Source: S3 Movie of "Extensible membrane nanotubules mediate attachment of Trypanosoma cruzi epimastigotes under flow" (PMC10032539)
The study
The authors let cultured T. cruzi epimastigotes (DA isolate, TcI; the flagellated form found in the insect gut) attach to the floor of a parallel-plate flow chamber, pass PBS over them at controlled rates, and use several kinds of microscopy to study how attached parasites respond mechanically to shear stress.

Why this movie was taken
It follows one surface-attached epimastigote through part of a shear stress cycle. Pulses in the cycle are 0.31, 0.62, 0.93 and 1.24 pN/µm², each 20 s with 20 s pauses; this movie includes the 0.93 and 1.24 pulses and the pause between them. Single grey transmitted-light view, with no fluorescent marker; whether it is phase contrast or DIC is not stated. Printed labels give flow status and shear stress; an arrow in the first frame marks the "anchoring point to the surface". Videos were acquired at 10 frames per second; the file contains many repeated frames and no clock is visible in the frames supplied. Scale bar 20 µm.

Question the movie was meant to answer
How do the position, shape and movement of an attached parasite relate to its point of attachment when flow is on and when it is off?

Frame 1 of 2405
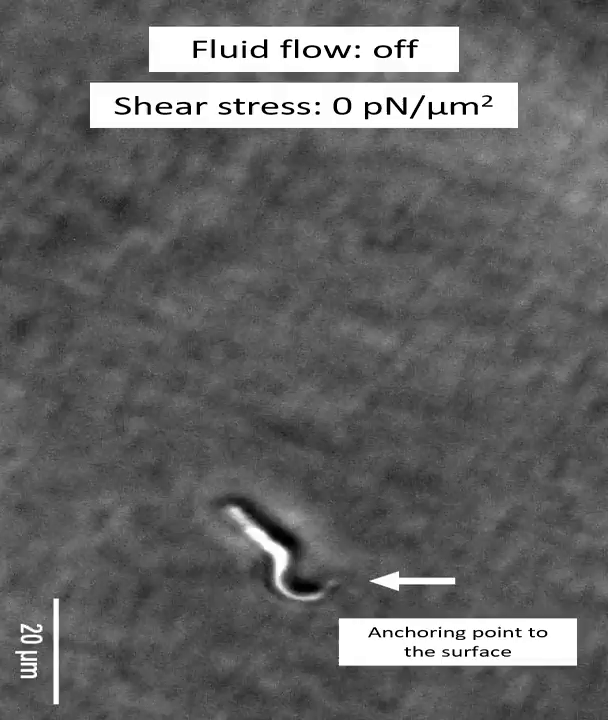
The parasite is resting without flow, held to the chamber floor at one end and free to swing or bend about that hold. An epimastigote is a spindle-shaped cell stiffened by a corset of microtubules under its membrane. Its single flagellum emerges from a pocket near the anterior end, runs along the body and continues beyond it as a free, flexible length. In swimming trypanosomatids, beats usually travel from flagellar tip to base and pull the cell flagellum-first. In the insect gut, the flagellum also serves as the holdfast.

Here the thicker, nearly straight part, about 15 µm long, is probably the cell body. The thin part curving from it toward the marked anchoring point is probably the free flagellum, so the cell appears tethered near its flagellar tip. Its sharp bend means the tether is not pulled taut, as expected with no drag on the body. One frame cannot show whether that bend is part of an active beat or a resting curve.

Flow will drag mainly on the body, and the anchor must resist that load. The test is whether the parasite aligns, straightens or detaches, and whether its own movement returns once flow stops.

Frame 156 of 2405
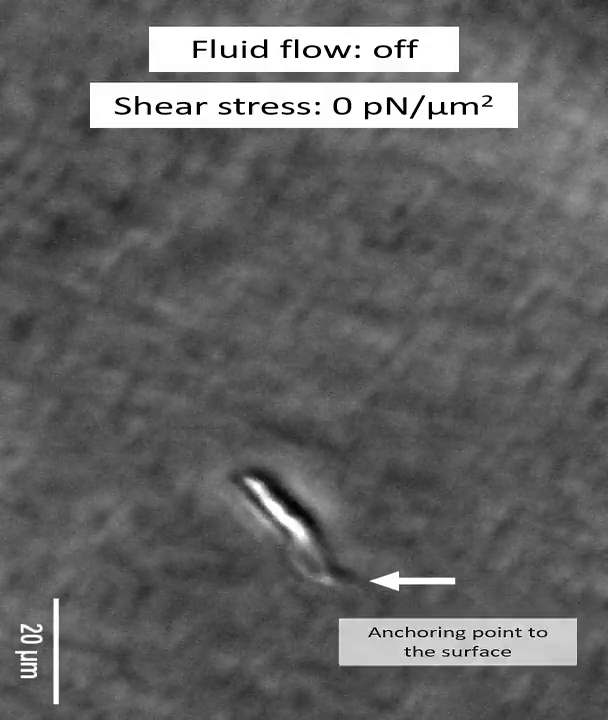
The parasite is thrashing under its own power in still fluid, pivoting about a fixed hold. In the first two seconds or so its flagellum whips from an open hook to a tight hairpin, unfolds into an S and then almost straightens, while its outer end stays within a few micrometres of the marked anchor. The body is flung round by about 65° and back, and its free posterior end sweeps up to about 14 µm. This settles the earlier doubt: such tight, changing bends and swings without flow are far too large for thermal motion and point to active beating, presumably by dynein motors sliding the axonemal microtubules.

The body itself curves, then straightens and extends away from the anchor. Since the flagellum runs along the body, its bending can flex the microtubule corset, and the tether turns thrust into swinging rather than swimming.

After that the body holds nearly the same direction while the flagellum looks faint and doubled, probably because it now beats faster than one exposure can resolve: free epimastigotes beat at about 10–15 Hz (PMC4636178). The slack, mobile tether is the no-flow baseline.

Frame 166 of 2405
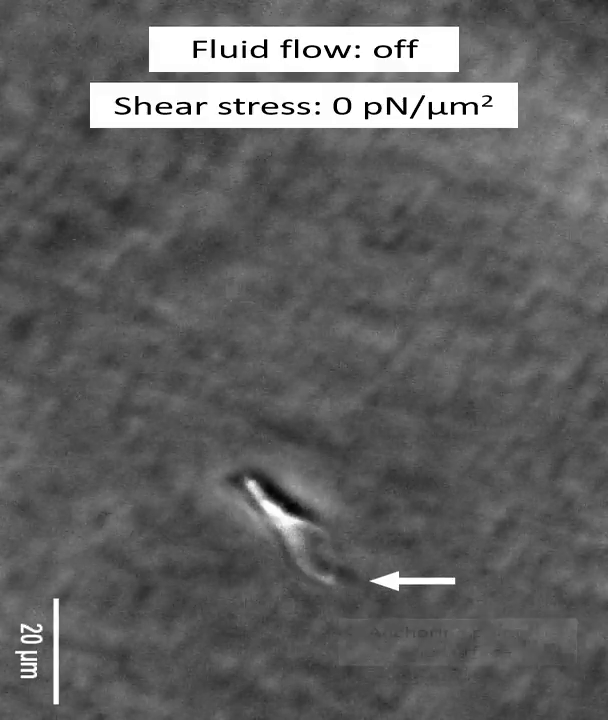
The flagellum keeps beating between a steady body and a steady anchor, still without flow. Its two faint outlines, nearly closed up beside the anterior end at first, spread into a ring several micrometres across. They then become a fork, with one branch curving down to the anchor and a shorter one fading out beside the body. The ring is either a real loop bowing out of the focal plane or the two extremes of a fast beat blurred into one exposure; a second flagellum in a dividing cell is less likely but cannot be excluded.

The body hardly changes direction, and its posterior end shifts only a micrometre or two. So beating need not swing the whole cell: to-and-fro bends probably largely cancel, while the bulkier, stiffer body meets more viscous drag than the thin flagellum. The anchor holds through these changes, and the slack in the flagellum shows that it is not under steady tension.

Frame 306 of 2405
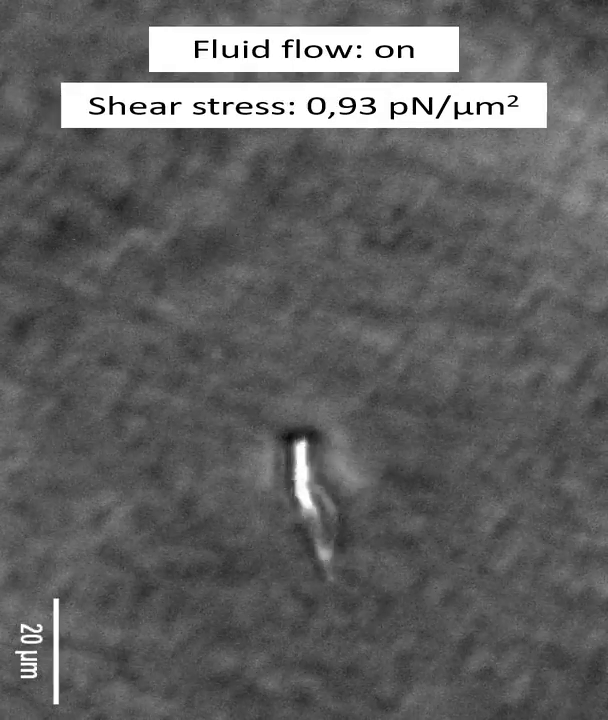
The parasite has just been turned about its anchor like a weathervane, probably by drag as the 0.93 pN/µm² pulse begins. Until then it swings modestly, its flagellum appearing at times as one smooth S and at times as a ring, while the posterior end also doubles once. This weakens the second-flagellum idea and favours beat blur, or a loop out of focus.

The cell then turns roughly 40–50° within about half a second, its posterior end moving some 15–20 µm, presumably downstream. The turn comes just before the printed label switches to flow on, so either the label lags the real flow or the cell swung itself. Its own early thrashing turned the body even further, so size alone cannot decide. However, the new heading has held since, and the posterior end has already edged about 4 µm further, which suits a steady pull better than a stroke.

The flagellar end stays within a few micrometres of its earlier position, so the anchor holds, perhaps with some give. The flagellum still shows two bowed outlines, so the tether is not fully straight and the beat continues.

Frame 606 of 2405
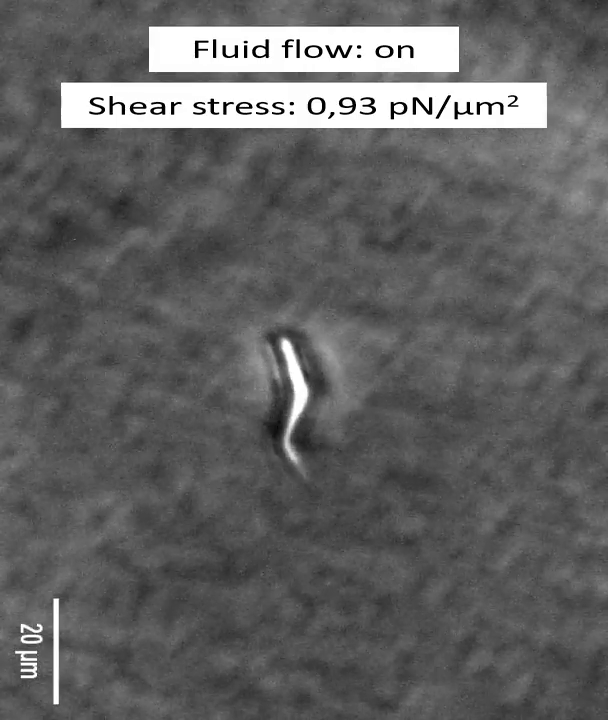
The parasite is yielding to flow but stays restrained. By now the whole visible cell has moved about 18 µm, posterior first, presumably downstream, with most of the shift in the first two seconds and slower progress later. Near the end it goes a few micrometres beyond this and comes back by a similar amount while flow stays on, which a detached cell would be unlikely to do.

The visible cell keeps an end-to-end length of roughly 24–28 µm, shortest when kinked, so it is not itself stretching. Probably something unseen links it to the floor: a thin membrane tether pulled from the flagellum, as in leukocytes under flow (PMC8230032). A tiny spot remains fixed at the original anchoring point after the flagellum has left it, perhaps the floor end of that link, which makes an anchor sliding along the surface less likely.

The flagellum still bends under load, but its beat has probably slowed. It shows one crisp outline instead of a blur, goes from nearly straight to sharply kinked to S-shaped, and can hold a kink for about a second. The authors describe reduced beating during nanotubule extension in a companion movie. The single outline further weakens the second-flagellum idea.

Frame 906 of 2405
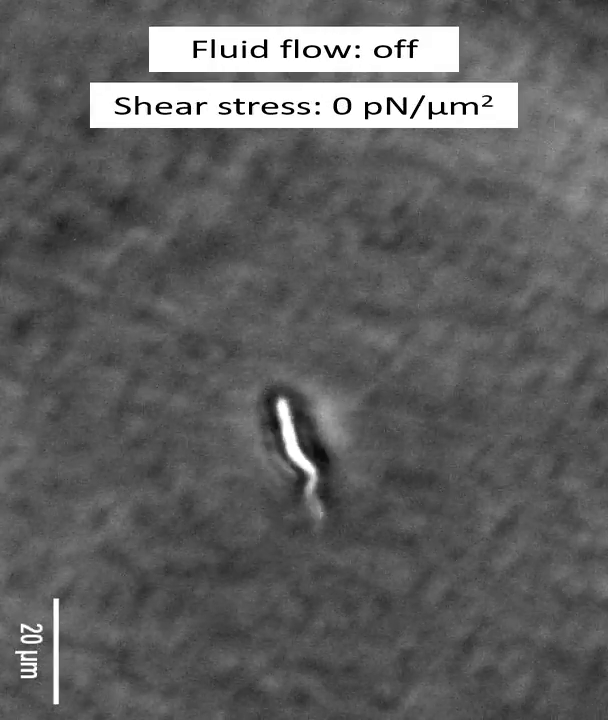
The parasite springs back toward its original anchoring region as the flow ends, so the link to the floor has survived the pulse. While flow continues, the cell stays near a holding position: its posterior end shifts only 2–3 µm as the flagellum slowly changes between nearly straight and bent shapes, at times keeping one shape for several seconds. Drag is thus probably balanced by tension in the unseen link, with flagellar thrust perhaps helping.

The return is abrupt. The posterior end comes back about 12 µm and the visible flagellar end about 9–10 µm, most of it in the two-thirds of a second before the printed label turns to off, so the real flow had probably already stopped. This reverses roughly half or more of the earlier displacement. Still fluid alone would not carry the cell back, and irreversible anchor sliding cannot explain the return. An elastic membrane tether would explain it, but flagellum-first swimming could contribute, since the flagellum leads and remains bent.

The visible cell keeps much the same length, so the recoil does not come from shortening of the stiff body. Whether the remaining displacement recovers will help separate slow relaxation from lasting extension or slip.

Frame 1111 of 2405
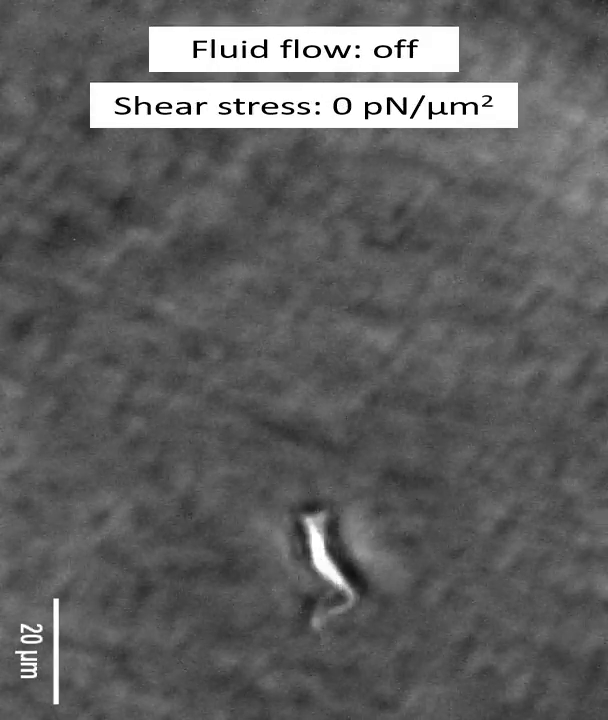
The parasite keeps travelling back toward its anchoring region without flow, and active swimming now probably adds to any elastic recoil. It moves flagellum first by another 20 µm or so, about 22 µm at the posterior end. It slows partway, then advances faster. A relaxing membrane tether, heavily damped by fluid, should only slow as its tension falls, so the late speed-up points to flagellar thrust. Residual backflow in the chamber could add to it.

The beat looks freer as the cell returns. The flagellum folds from a gentle curve into sharp hooks, while the body flexes and swings by several tens of degrees, much like the pre-flow baseline. Those hooks bring the two ends to about 21 µm apart, which is folding rather than body shortening.

Including the first recoil, the visible flagellar end has come back about 30 µm, apparently at least as far as the flow carried it. That argues against lasting slip or extension and suggests the link is now slack.

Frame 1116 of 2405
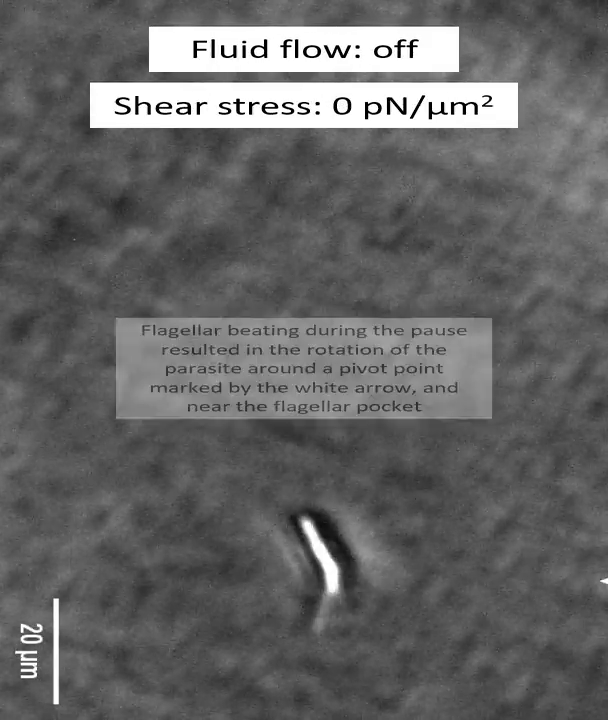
The flagellum unfolds part of its stroke in still fluid, and the bend spreads into the body while the parasite barely changes place. The flagellum goes from a sharp hook to a nearly straight, fainter length, but its visible end stays within about a micrometre. The anterior end of the body shifts 2–4 µm and the posterior end about 1.5 µm. The body's gentle curve also reverses, as expected if an active bend passes through the part of the flagellum running along the cell, flexing the microtubule corset.

The authors' caption reports rotation during this pause about a pivot near the flagellar pocket, where the flagellum leaves the body. No clear rotation shows yet, as the overall axis turns only a few degrees, and the arrow has not reached its target. A pivot there would qualify my flagellar-tip tether model, through either adhesion near the pocket or simply hinging where flagellum and body meet. Here the visible flagellar end moves least, but so small a change cannot decide.

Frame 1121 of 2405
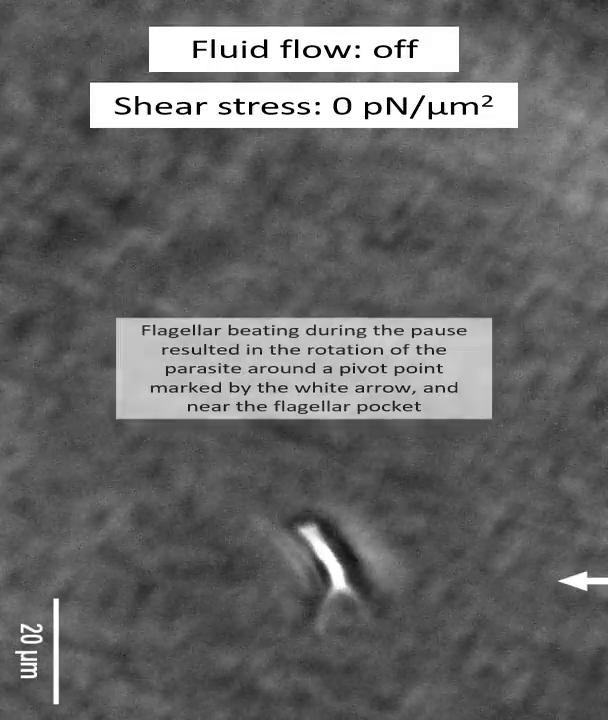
The flagellum drives a small turn of the body in still fluid, the first step consistent with the rotation the authors describe. The body's axis turns by about 10–12°, with its anterior end moving about 2 µm and its posterior end about 1.5 µm the opposite way across the axis. The thin cell therefore turns about somewhere along its own length here, not yet cleanly about the flagellar pocket, although the incoming arrow is level with the anterior end of the body, roughly where the pocket should lie.

The flagellum, a single length a moment earlier, now forks from the anterior end. One branch keeps its outer end within about a micrometre of its former place; the other, fainter and shorter, bows to the opposite side. A fork that comes and goes again favours a fast beat blurred within one exposure, or a loop out of focus, over a second flagellum. Sideways force from this beat, acting at the anterior end, probably supplies the torque. The nearly still outer end still fits a distal tether, so the pivot remains unsettled.

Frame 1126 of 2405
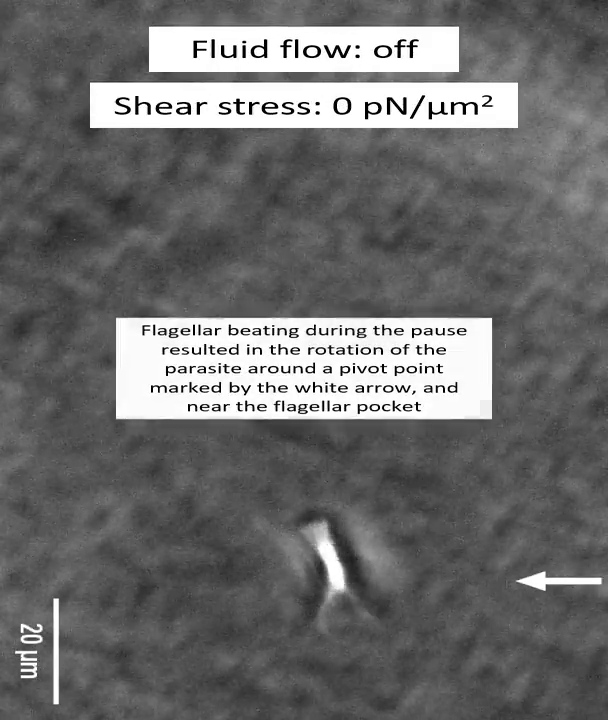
The parasite is now pivoting near its anterior end, which fits the authors' flagellar-pocket pivot better than the previous small turn did. Still without flow, the body's axis turns by roughly another 10°. The posterior end sweeps about 2 µm sideways, while the anterior end, where the flagellum emerges, shifts less than about 1 µm. The posterior half also looks smeared into a wedge that narrows toward the anterior, as expected if the body swung during the exposure about a point near the pocket, although tilt out of focus could contribute.

The flagellum still forks, and the once-short second branch now reaches several micrometres to the opposite side. This probably shows the two sides of one fast beat, whose sideways force turns the body. One branch again keeps its outer end within about a micrometre, so a distal tether remains possible: the cell may be hinging at the pocket rather than adhering there.

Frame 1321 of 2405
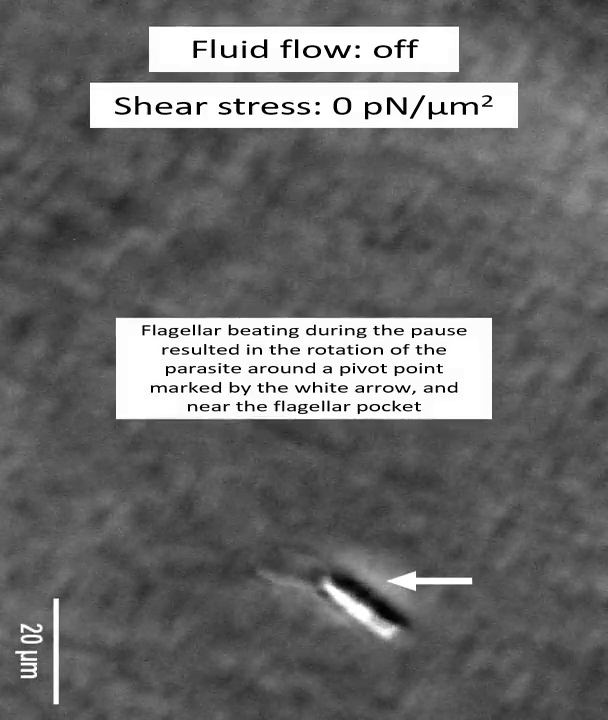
The parasite is now spinning as a whole about the region where its flagellum emerges, which supports the authors' pivot near the flagellar pocket. In still fluid the body turns about 145° in one direction, with one slower stretch. Its posterior end sweeps a broad arc, while the anterior end wanders only about 3–6 µm.

The flagellum swings round with the body, remaining roughly opposite it, and its outer end finishes some 15 µm from where it started. My argument for a distal tether from its steady outer end therefore no longer holds. Adhesion near the pocket fits better, although a slack, unseen link could still be present.

Steady one-way turning suggests that the beat is asymmetric: it would make a free cell swim in circles, but here probably acts as torque against a loose hold. The forked outline returns repeatedly, probably marking the two sides of the beat, though a second flagellum remains possible. The body's visible length also grows by several micrometres, probably as a tilted cell swings flatter rather than by stretching.

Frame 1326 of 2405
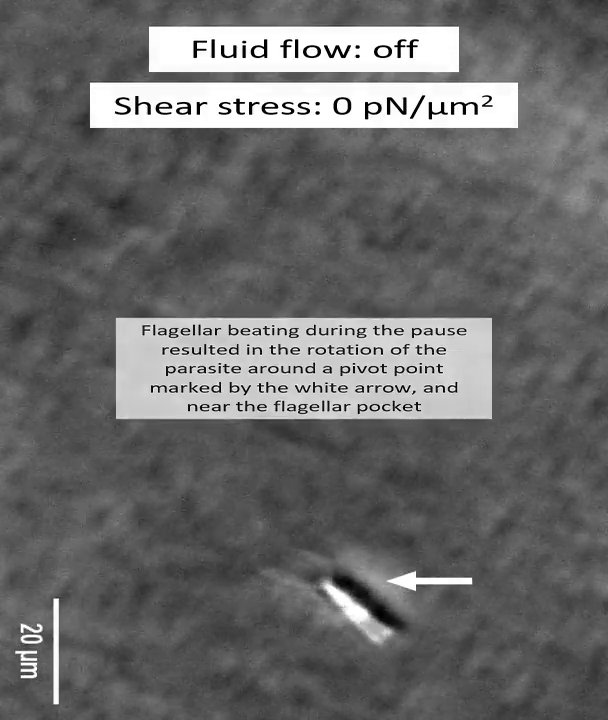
The parasite makes another small turn about its anterior end in still fluid, so the pivot near the flagellar pocket still holds. The posterior end moves about 2 µm sideways, turning the body by some 5–8°, while the anterior end shifts less than about 1 µm. The body again smears into a wedge, sharp at the anterior and widening toward the posterior, as expected if it swung during the exposure about a point near the pocket.

The flagellum's clearer strand fades, leaving two faint branches that diverge from the anterior end, most simply the two sides of a fast beat. That beat probably supplies the sideways force that turns the stiffer body. So small a step cannot show whether the one-way rotation continues or the cell is just rocking with each stroke, nor separate adhesion at the pocket from a slack link nearby.

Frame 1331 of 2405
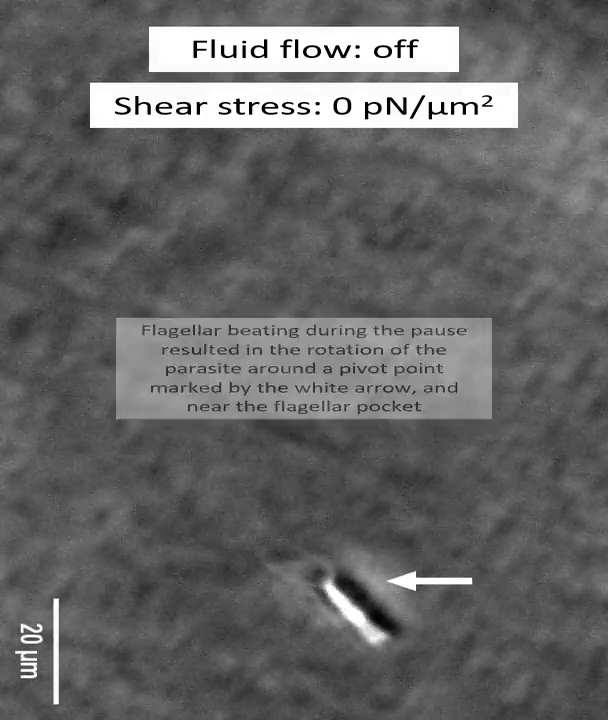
The parasite keeps turning about its anterior end in still fluid at much the same pace as before. The posterior end moves little more than 1 µm, turning the body by roughly 5°, while the anterior end shifts less than 1 µm. That matches the average over the surrounding second or two, so the turn looks steady rather than stepwise.

The body's wedge-shaped smear gives way to sharp, nearly parallel edges. Since free epimastigotes beat at about 10–15 Hz (PMC4636178), an exposure of about a tenth of a second should span roughly one whole beat. The sharper edges therefore probably mean that the body rocked less during this exposure, not that the flagellum stopped, although a tilted body settling flatter would look similar.

The two faint flagellar branches draw closer, and a small dark spot appears beside the anterior end. This is probably the flagellum's base curving through focus; it cannot be identified as the pocket itself. The small, local movement fits the pocket-side pivot but still cannot distinguish adhesion there from a slack link.

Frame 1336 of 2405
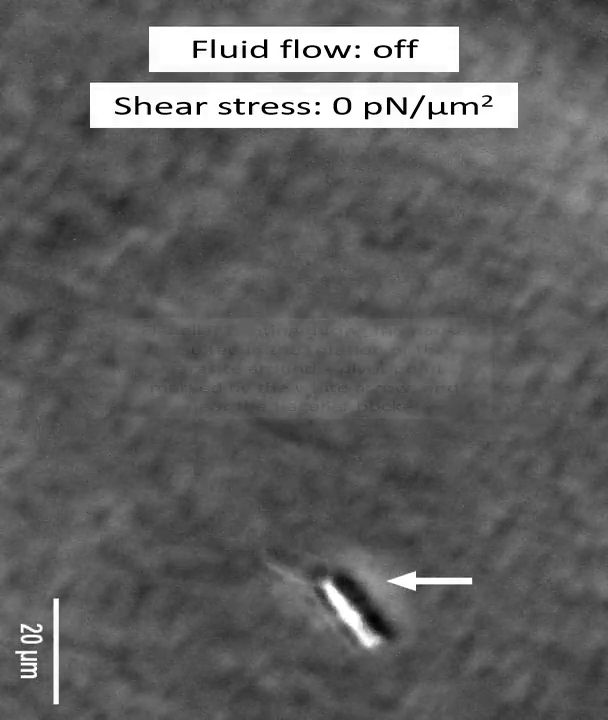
The parasite keeps edging round its anterior end in still fluid, while its flagellum changes shape more than its body moves. The posterior end shifts about 1 µm, turning the body by roughly 4–6°, and the anterior end again moves less than 1 µm. The body's edges stay sharp even though the turn keeps its pace, so the rotation itself is too slow to blur the body; the earlier wedge probably came from faster rocking with each beat.

The two faint flagellar branches give way to one clearer, nearly straight strand about 10 µm long. This again favours two sides of a beat, or a loop leaving focus, over a second flagellum. The strand's outer end stays within about 1 µm of its former place, but over so small a turn this does not revive the distal-tether model.

The dark spot beside the anterior end persists as the strands change, so it may be a more stable part of the anterior end than the passing flagellar curve I proposed.

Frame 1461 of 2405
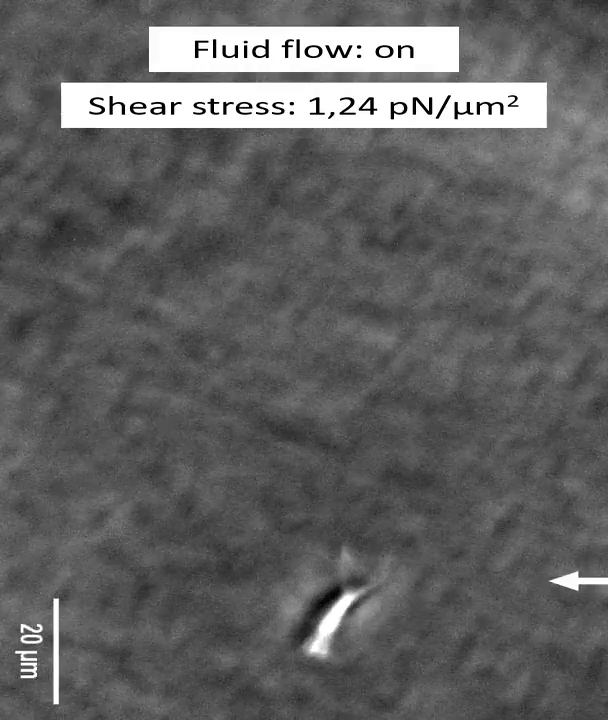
The parasite's beat turns it about its anterior end through the last of the pause, and at the moment the 1.24 pN/µm² label appears it shows no sign of being pushed. In still fluid the body turns roughly 50° one way, its posterior end sweeping an arc while the anterior end shifts only about 4 µm, then almost stalls for a second or more. This was therefore sustained turning, not rocking, and it fits the pocket-side pivot.

The flagellum goes from one strand to a cup and then a V with a faint fan between its arms. A fan suggests many positions of one fast beat blurred within an exposure. The dark spot stays between the arms as the cell turns, so it probably belongs to the anterior end.

The body then curves and turns another 15–20° in the same direction. This renewed turn begins before the label changes, and the cell shows no bulk shift like that at 0.93. Continued beating is therefore the better explanation, and the real flow may not yet have reached the cell.

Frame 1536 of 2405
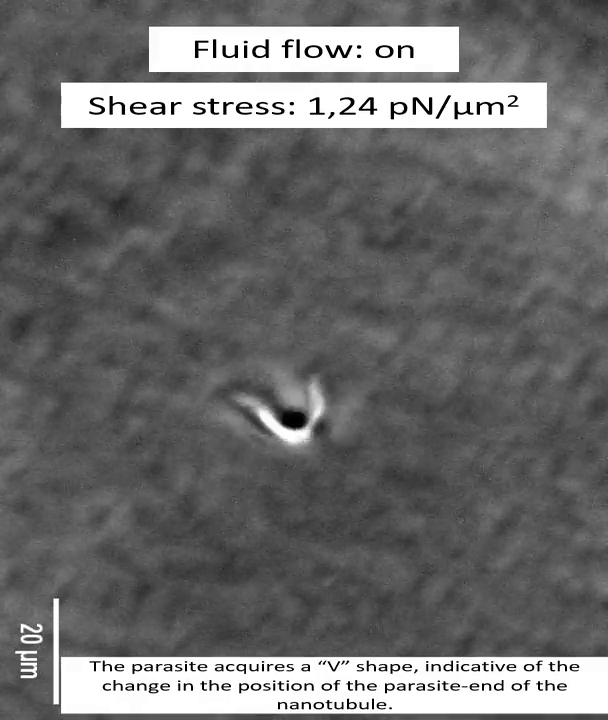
The flow now carries the parasite downstream while something restrains it near the flagellar pocket, folding it into a V. For about two-thirds of a second after the label turns on, the cell only keeps turning slowly on the spot, so the real flow probably starts late. Drag then takes hold abruptly: the body swings about 40° and the whole cell shifts about 7 µm in a sixth of a second, and soon the posterior points downstream. The cell is next carried to more than 30 µm from where it stood, farther than at 0.93 pN/µm², at roughly 20 µm per second and perhaps a little slower at the end.

The body and the roughly 10 µm flagellum end up as arms trailing downstream from an apex pointing upstream, as expected if the load is borne where they meet. The authors' label says the V indicates a changed parasite-end of the nanotubule. That invisible link is probably a thin membrane tube lengthening under load, its cell end now near the pocket. A beat could sharpen the bend, but at this shear even fluid only a micrometre above the floor moves at about a millimetre per second, so a free cell would be swept away far faster.

The dark spot was a full-length band along the body before it condensed inside the V, so it may be optical shading at the bend rather than the stable anterior structure I proposed.

